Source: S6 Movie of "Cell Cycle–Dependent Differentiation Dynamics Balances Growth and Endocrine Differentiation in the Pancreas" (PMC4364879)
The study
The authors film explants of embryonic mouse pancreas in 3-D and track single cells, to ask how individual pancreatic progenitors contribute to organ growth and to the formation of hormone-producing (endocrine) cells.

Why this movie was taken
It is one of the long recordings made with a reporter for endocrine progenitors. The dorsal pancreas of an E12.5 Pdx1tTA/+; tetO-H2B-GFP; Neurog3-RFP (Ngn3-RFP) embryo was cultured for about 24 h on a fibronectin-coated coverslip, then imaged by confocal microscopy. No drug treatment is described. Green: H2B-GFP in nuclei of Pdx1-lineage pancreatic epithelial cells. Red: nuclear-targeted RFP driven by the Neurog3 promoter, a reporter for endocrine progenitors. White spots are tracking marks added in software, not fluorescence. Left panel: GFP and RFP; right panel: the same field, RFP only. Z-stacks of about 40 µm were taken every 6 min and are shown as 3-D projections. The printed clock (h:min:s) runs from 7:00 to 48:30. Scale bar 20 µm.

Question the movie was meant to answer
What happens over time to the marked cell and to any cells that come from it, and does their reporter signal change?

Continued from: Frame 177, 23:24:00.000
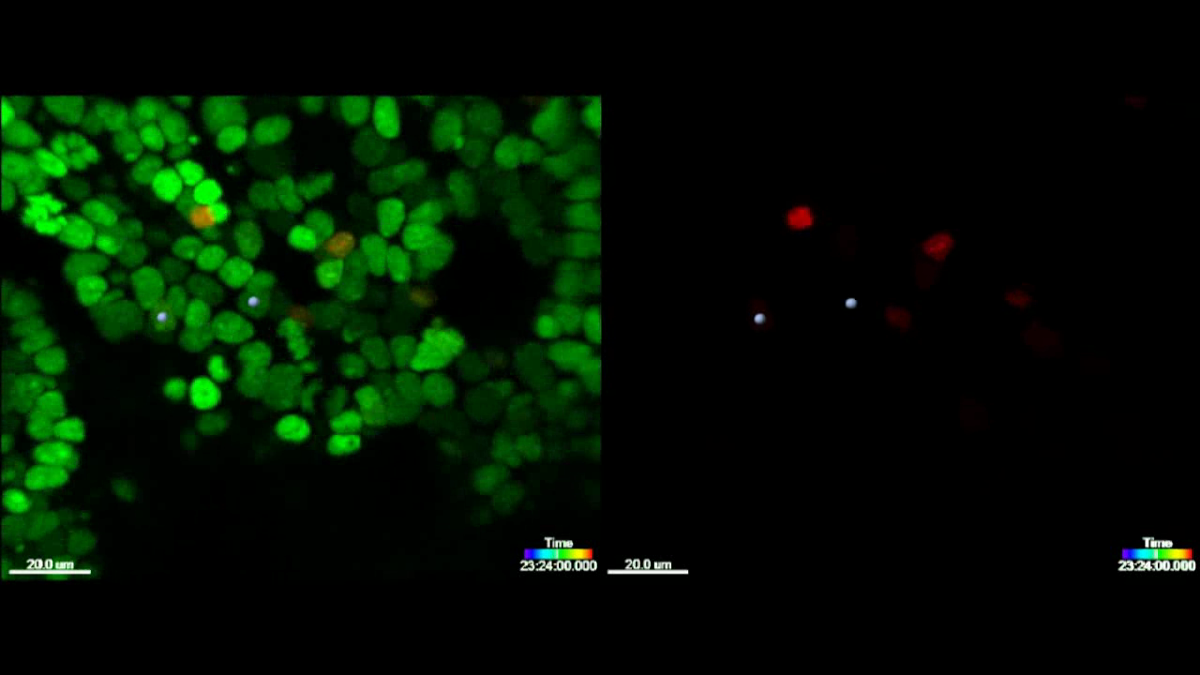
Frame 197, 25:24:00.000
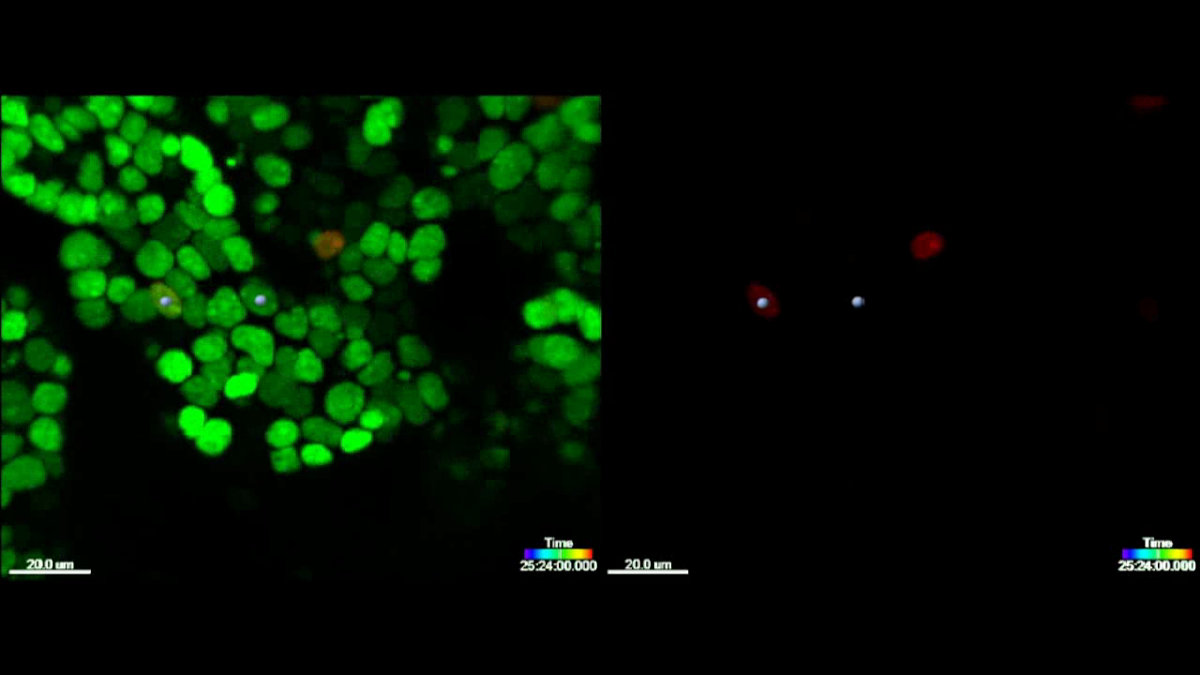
Endocrine commitment inside the marked clone is now confirmed, and it remains limited to one sister. The Neurog3-RFP that began to rise at about 22:18–22:36 persists in her nucleus, climbs gradually through 24:42 and is unmistakable by 25:24. This steady accumulation fits a promoter that stays on, about 16 h after birth. Her sister has the same age and parent but shows no RFP. The positive signal beside her at 24:06–24:42 belongs to an adjacent cell. Both remain undivided, so the sisters are now asymmetric in reporter state. Unequal Notch signalling is a possible cause, but the second sister may simply be later.

The sisters move from about 24 to 32 µm apart, then return to 24 µm, so this divergence does not accompany lasting dispersal.

The oldest committed cell is bright at 24:48 and missing six minutes later, at 24:54, along with several faint ones. RFP cannot decay that fast, and nuclei across the whole field change in the same step, so these cells probably left the imaged depth rather than losing endocrine identity. The brighter cluster cell stays positive.

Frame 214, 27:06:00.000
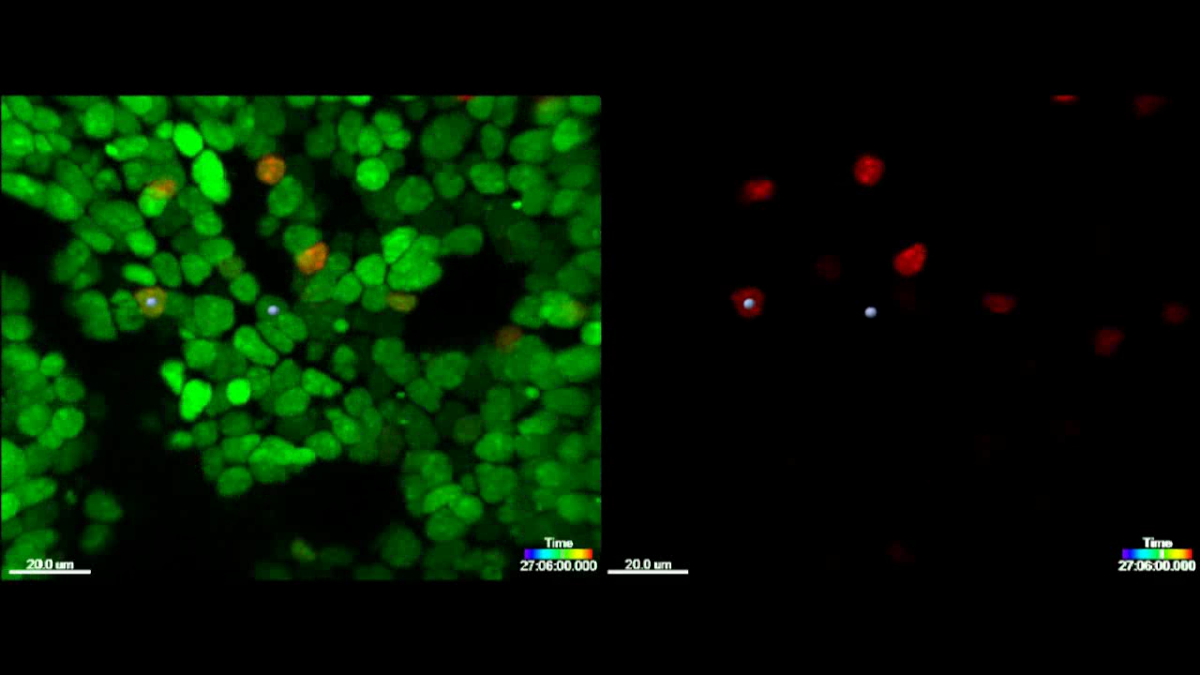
Endocrine commitment stays confined to one marked sister. Her Neurog3-RFP nearly doubles by 26:48 while her H2B-GFP changes little, so reporter is still accumulating and depth alone does not explain the rise. Her sister remains reporter-negative almost 18 h after their birth, and neither has divided. The difference has now lasted more than four hours, which makes a brief lag less likely but does not exclude later activation. The sisters separate from about 23 to 30 µm, within their earlier range, so this need not be fate-linked migration.

Outside the clone, the bright cluster cell also accumulates RFP. A weakly positive cell lies between the sisters from 26:00, and another above it strengthens from faint at 26:00 to bright by 27:06. Several more positive cells appear together at 27:06, as many additional H2B-GFP nuclei come into view. That points to a shift in imaged depth rather than a wave of commitment, and supports the view that cells lost at 24:54 had only left the imaged volume.

A reporter-negative progenitor divides right beside the positive sister: its nucleus is lobed at 26:42, forms a bar-like metaphase plate at 26:48 and has separated into two parallel bodies by 26:54.

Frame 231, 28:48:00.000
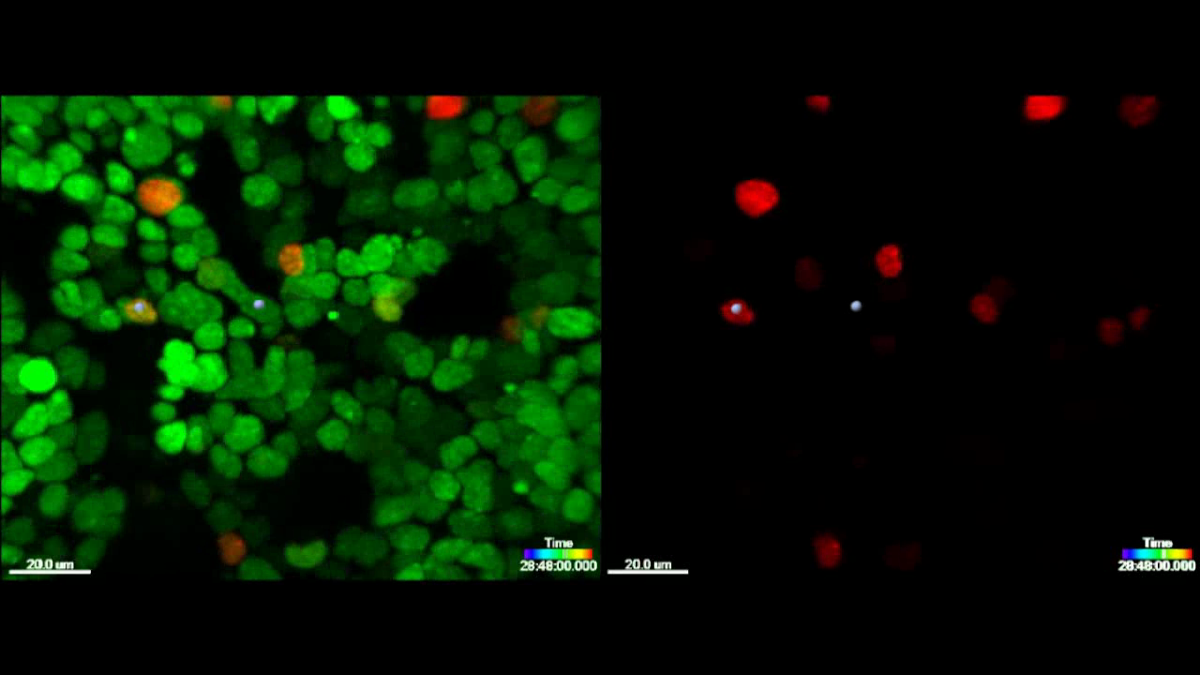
Both sisters keep their separate reporter states: the committed one accumulates more Neurog3-RFP, while the other stays negative and undivided about 19 h after birth. The positive sister's RFP rises relative to her H2B-GFP and her nucleus looks smaller by 28:48. She now lies at the edge of a ring of nuclei around a nucleus-free centre. The sisters stay 26–32 µm apart, so they are not steadily dispersing.

Outside the clone, a committed cell travels about 18 µm along the cleft border between 27:42 and 28:36, while neighbouring nuclei and other committed cells shift much less, and it is then cut off at the edge of the view. Its nucleus becomes bilobed and narrow on the way, suggesting active migration through tight space. Another positive cell brightens greatly from 27:24 to 28:30 as its visible nuclear area roughly quadruples, so much of this is its nucleus coming fully into view; one far below rises gradually from near background. The cell between the sisters stays faint, so not every reporter-positive cell ramps up alike.

Proliferation continues: a ragged, condensed nucleus below the negative sister at 27:36–27:42 separates into two compact bars by 27:48, as a completed mitosis would.

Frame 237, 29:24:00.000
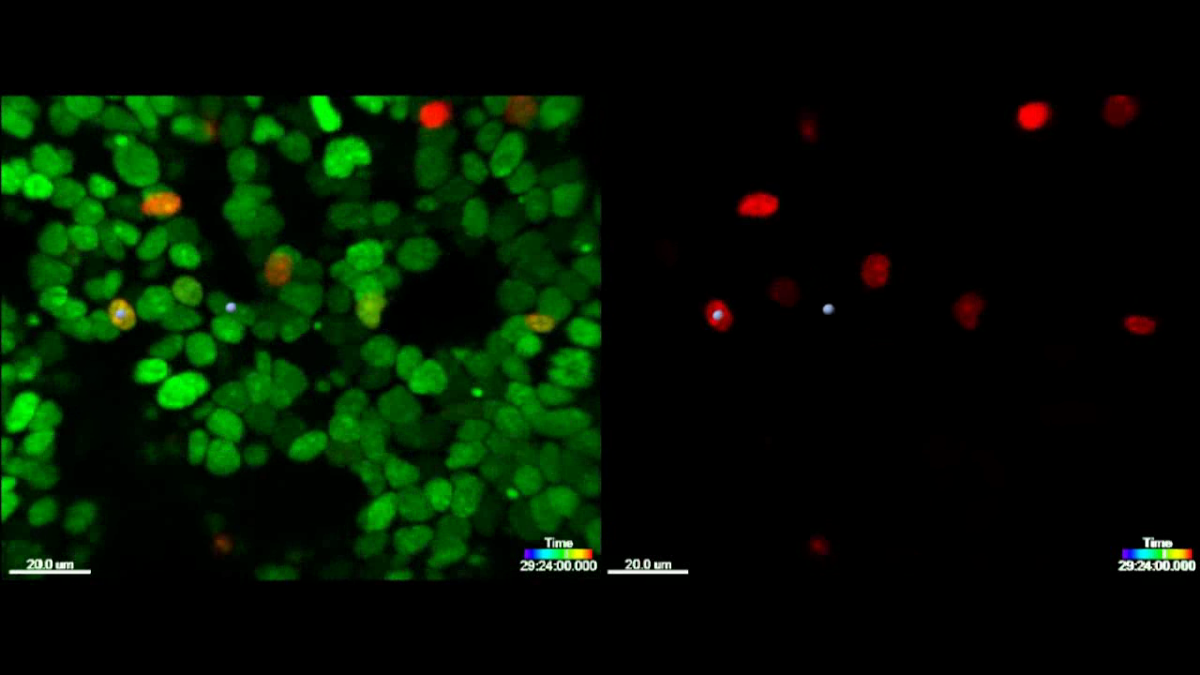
The marked sisters keep their split fates: one remains committed to the endocrine lineage, while the other is still Neurog3-RFP-negative almost 20 h after birth. Neither divides. The positive sister's nucleus flattens along the ring of epithelial nuclei at 29:00, then becomes an upright oval by 29:24 while keeping its RFP, so it probably turns or deforms within its cell as neighbours shift. The sisters stay about 27–30 µm apart. The weakly positive cell between them does not visibly ramp up.

At 29:00 many nuclei disappear or shrink together, several RFP-positive ones among them. The imaged depth probably shifted, so these cells did not lose endocrine identity; one far below is faintly back by 29:24. This also supports reading part of the earlier brightening as cells coming into view.

A progenitor divides beside a committed cell across the large nucleus-free space: its smooth nucleus at 28:48 is ragged and condensed at 28:54–29:00, and two compact, bright bodies lie apart by 29:06. The depth shift falls within this sequence but does not break it, so mitosis is the best reading.

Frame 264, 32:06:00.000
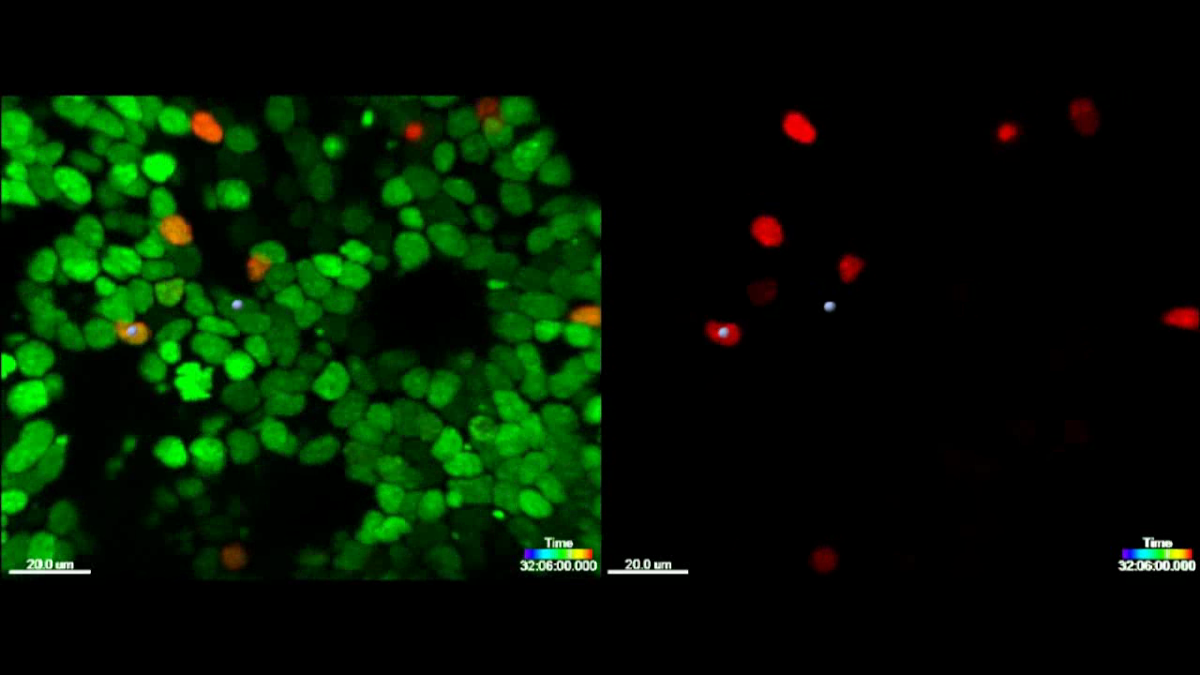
The marked sisters keep their opposite reporter states almost 23 h after birth: one stays committed to the endocrine lineage, while the other remains Neurog3-RFP-negative, and neither divides. The positive sister's RFP gains slightly on her H2B-GFP by 32:06, consistent with continued promoter activity and perhaps weaker GFP. The sisters close from about 27 to 21 µm by 30:48, separate to about 32 µm, then return to 27 µm, so they flex with the tissue rather than part. The weak cell between them still does not ramp up.

Outside the clone, one committed cell moves about 11 µm beyond the large nucleus-free space while brightening. A cell on the space's near side fades from 30:48 and is gone by 32:06; its shrinking profile suggests it leaves the imaged depth, although reporter decline is possible. Other positive cells change abruptly by 32:06, again suggesting a depth shift.

Reporter-negative progenitors still cycle: ragged nuclei appear near the positive sister at 30:18–30:48, and a lobed, condensed one lies below the sisters at 32:06, probably early mitosis.

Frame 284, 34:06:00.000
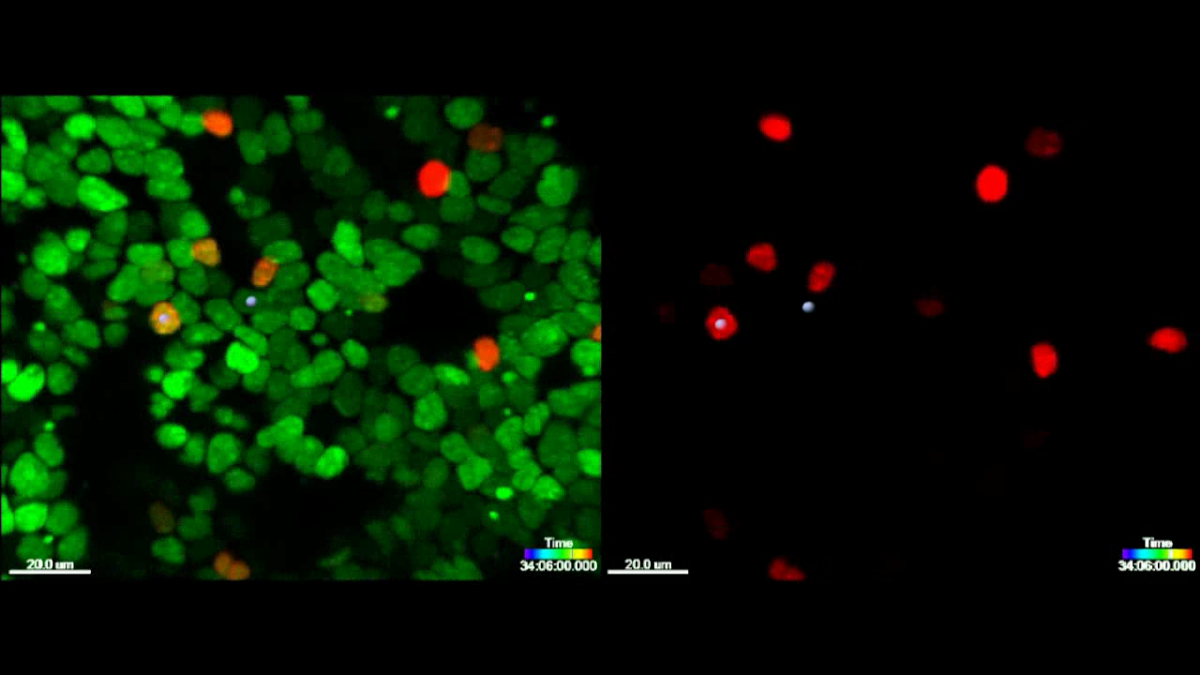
The marked sisters hold their split reporter states nearly 25 h after birth, and neither divides. The committed sister's nucleus changes from flattened to round by 32:48 and keeps strong Neurog3-RFP, so it probably turns or deforms without any change in commitment. Her sister stays reporter-negative; the positive nucleus beside her is a separate neighbour. The sisters draw together from about 27 to 22 µm, within their earlier range, and the weak cell near the committed sister still does not ramp up.

Outside the clone, a committed cell travels about 12 µm and its nuclear profile expands from 32:48. Another, bordering the large nucleus-free space, goes from barely detectable at 32:48 to bright by 34:06. Both gain area as well as RFP, so they are probably moving into the imaged depth, perhaps while still accumulating reporter.

The condensed nucleus below the sisters is replaced by compact bodies by 32:24, compatible with mitosis. Nearby, smooth, unequal globules at 33:06–33:24 look more like apoptotic fragmentation, so some progenitors are probably dying.

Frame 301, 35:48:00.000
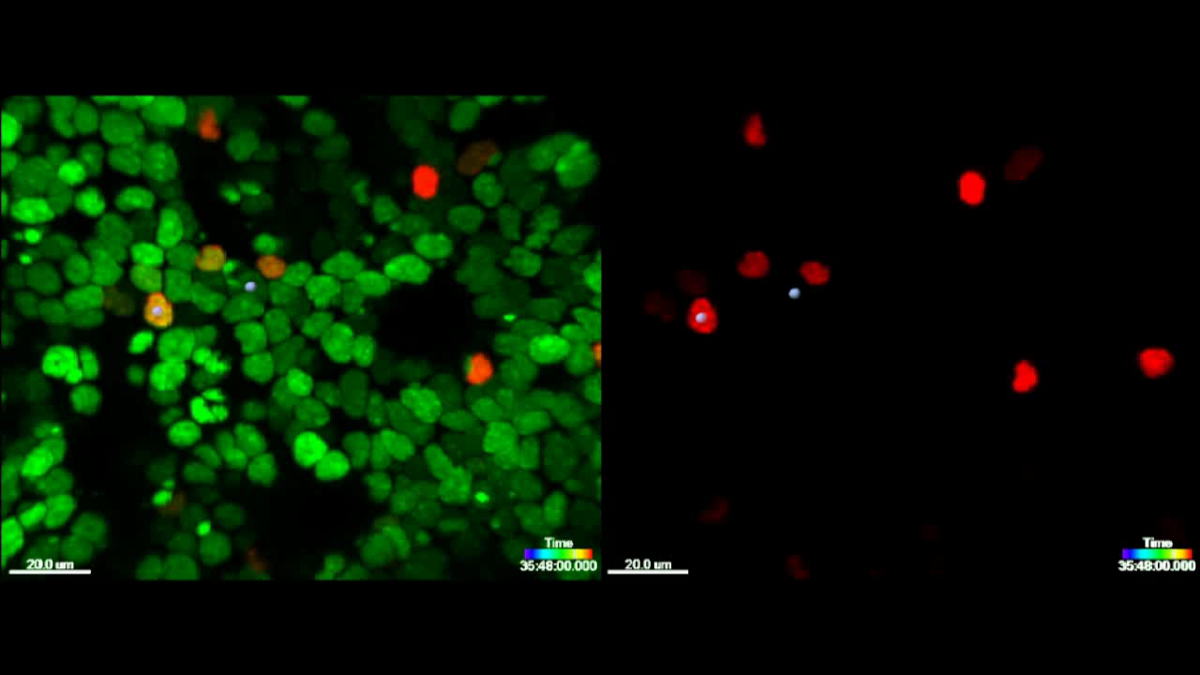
The marked sisters keep their opposite reporter states more than 26 h after birth, and neither divides. The committed sister's nucleus lengthens into an oval around 35:00 but keeps strong Neurog3-RFP, while the other sister remains a dim, reporter-negative nucleus. They stay 20–24 µm apart, so this pair is holding position. Two weakly positive cells beside the committed sister persist without ramping up, so commitment is not visibly spreading from her.

The positive neighbour of the negative sister shrinks to a sliver at 35:00 and recovers by 35:12, too fast for reporter turnover; its nucleus probably dips out of the imaged depth. The faint cell beside the large nucleus-free space dwindles and is gone by 35:12, perhaps the same way.

Below the sisters, a coarse nucleus at 35:00 becomes a prometaphase-like ring by 35:12, so progenitors still cycle. Elsewhere, lobed nuclei and small bright globules accumulate by 35:48; some probably reflect apoptosis, though segmented condensed nuclei could be mitotic.

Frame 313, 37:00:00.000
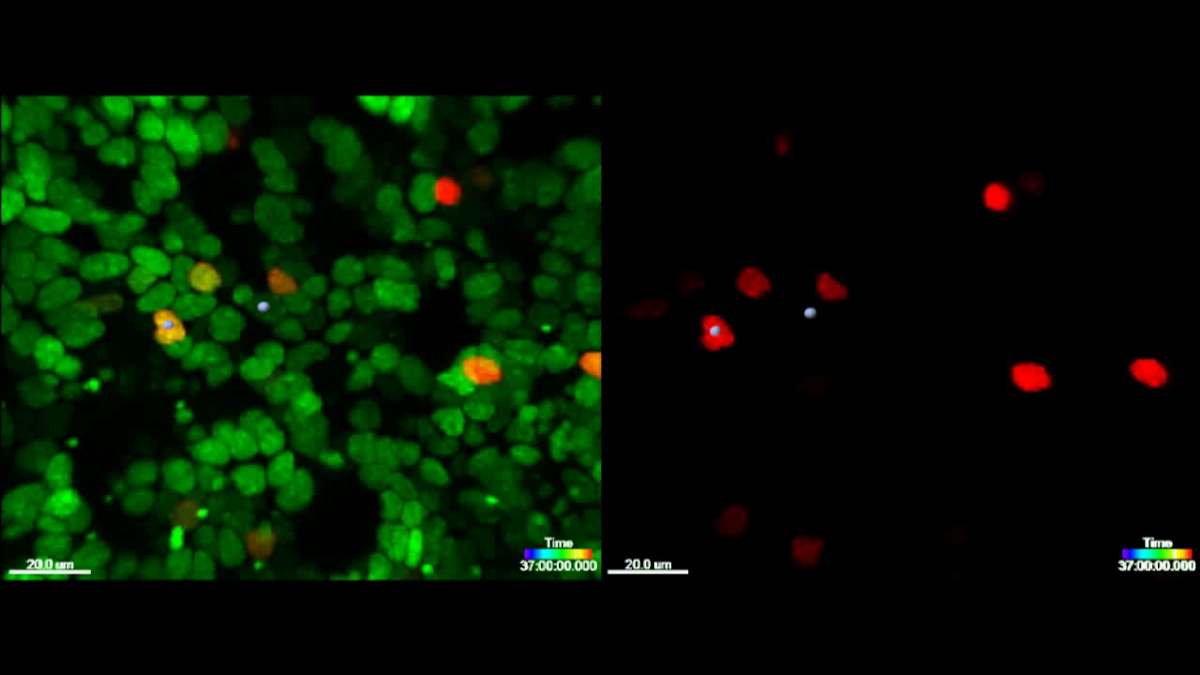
The marked sisters still hold opposite reporter states, more than 27 h after birth, and neither divides. The committed sister's nucleus tilts, becomes blockier and looks indented by 37:00, yet stays strongly Neurog3-RFP-positive, so it is probably deforming as neighbours press on it. Her sister remains dim and reporter-negative beside her separate positive neighbour. They stay about 24–28 µm apart, moving together with the surrounding tissue.

Two weakly positive cells far below gain RFP and nuclear area by 36:12, then change little or dip, so they are probably entering the imaged depth. The uppermost committed cell grows by 36:12 but shrinks to a sliver at 37:00, when many nuclei change together, again favouring a depth shift over reporter loss.

Below the sisters, a segmented, condensed nucleus at 36:00 becomes a bright, smooth ball by 36:06, which enlarges through 36:24 and fades toward an ordinary interphase nucleus by 36:42. That course fits a division seen end-on, with chromatin then decondensing, better than death, although two daughters are not resolved. Bright globules persist against a weakly positive cell throughout, favouring apoptotic debris, possibly engulfed, over brief mitosis.

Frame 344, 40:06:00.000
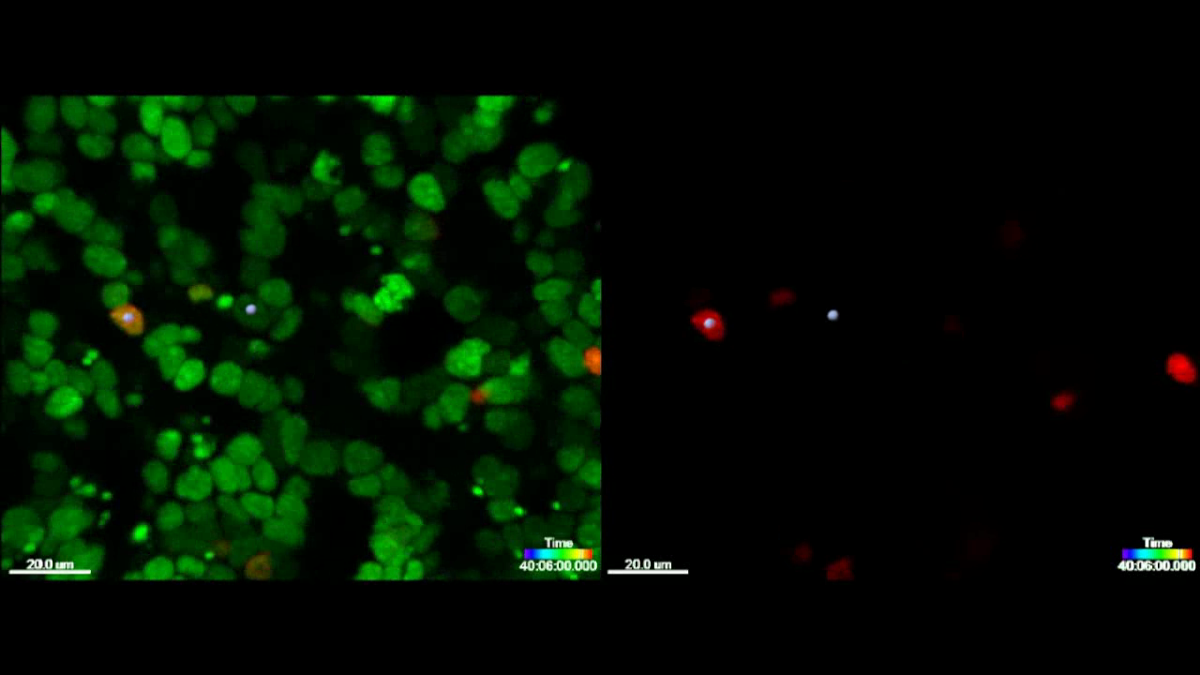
The marked sisters keep opposite reporter states almost 31 h after birth, and neither divides. The committed sister's nucleus becomes smaller and narrower by 39:36. Her Neurog3-RFP dims by about a fifth and her H2B-GFP by about a third, while surrounding nuclei dim too, so greater depth probably explains the loss and RFP still gains relative to GFP; her endocrine commitment is holding. Her sister remains a dim, reporter-negative interphase nucleus. They separate from about 24 to 33 µm by 39:06, then ease back to about 31 µm, within their earlier range.

Most other committed cells shrink or vanish, including the negative sister's positive neighbour by 39:06. One appears near the large nucleus-free space at 38:36 and has nearly gone by 40:06. Surrounding nuclei thin out too, so cells are probably leaving the imaged depth rather than losing identity, though some tissue loss is possible.

Cell death looks likelier: a compact, bright body beside the negative sister persists from 38:00 to 40:06, too long for ordinary mitosis, and globule clusters become more common. Progenitors still cycle, with ragged, condensed nuclei at 40:06.

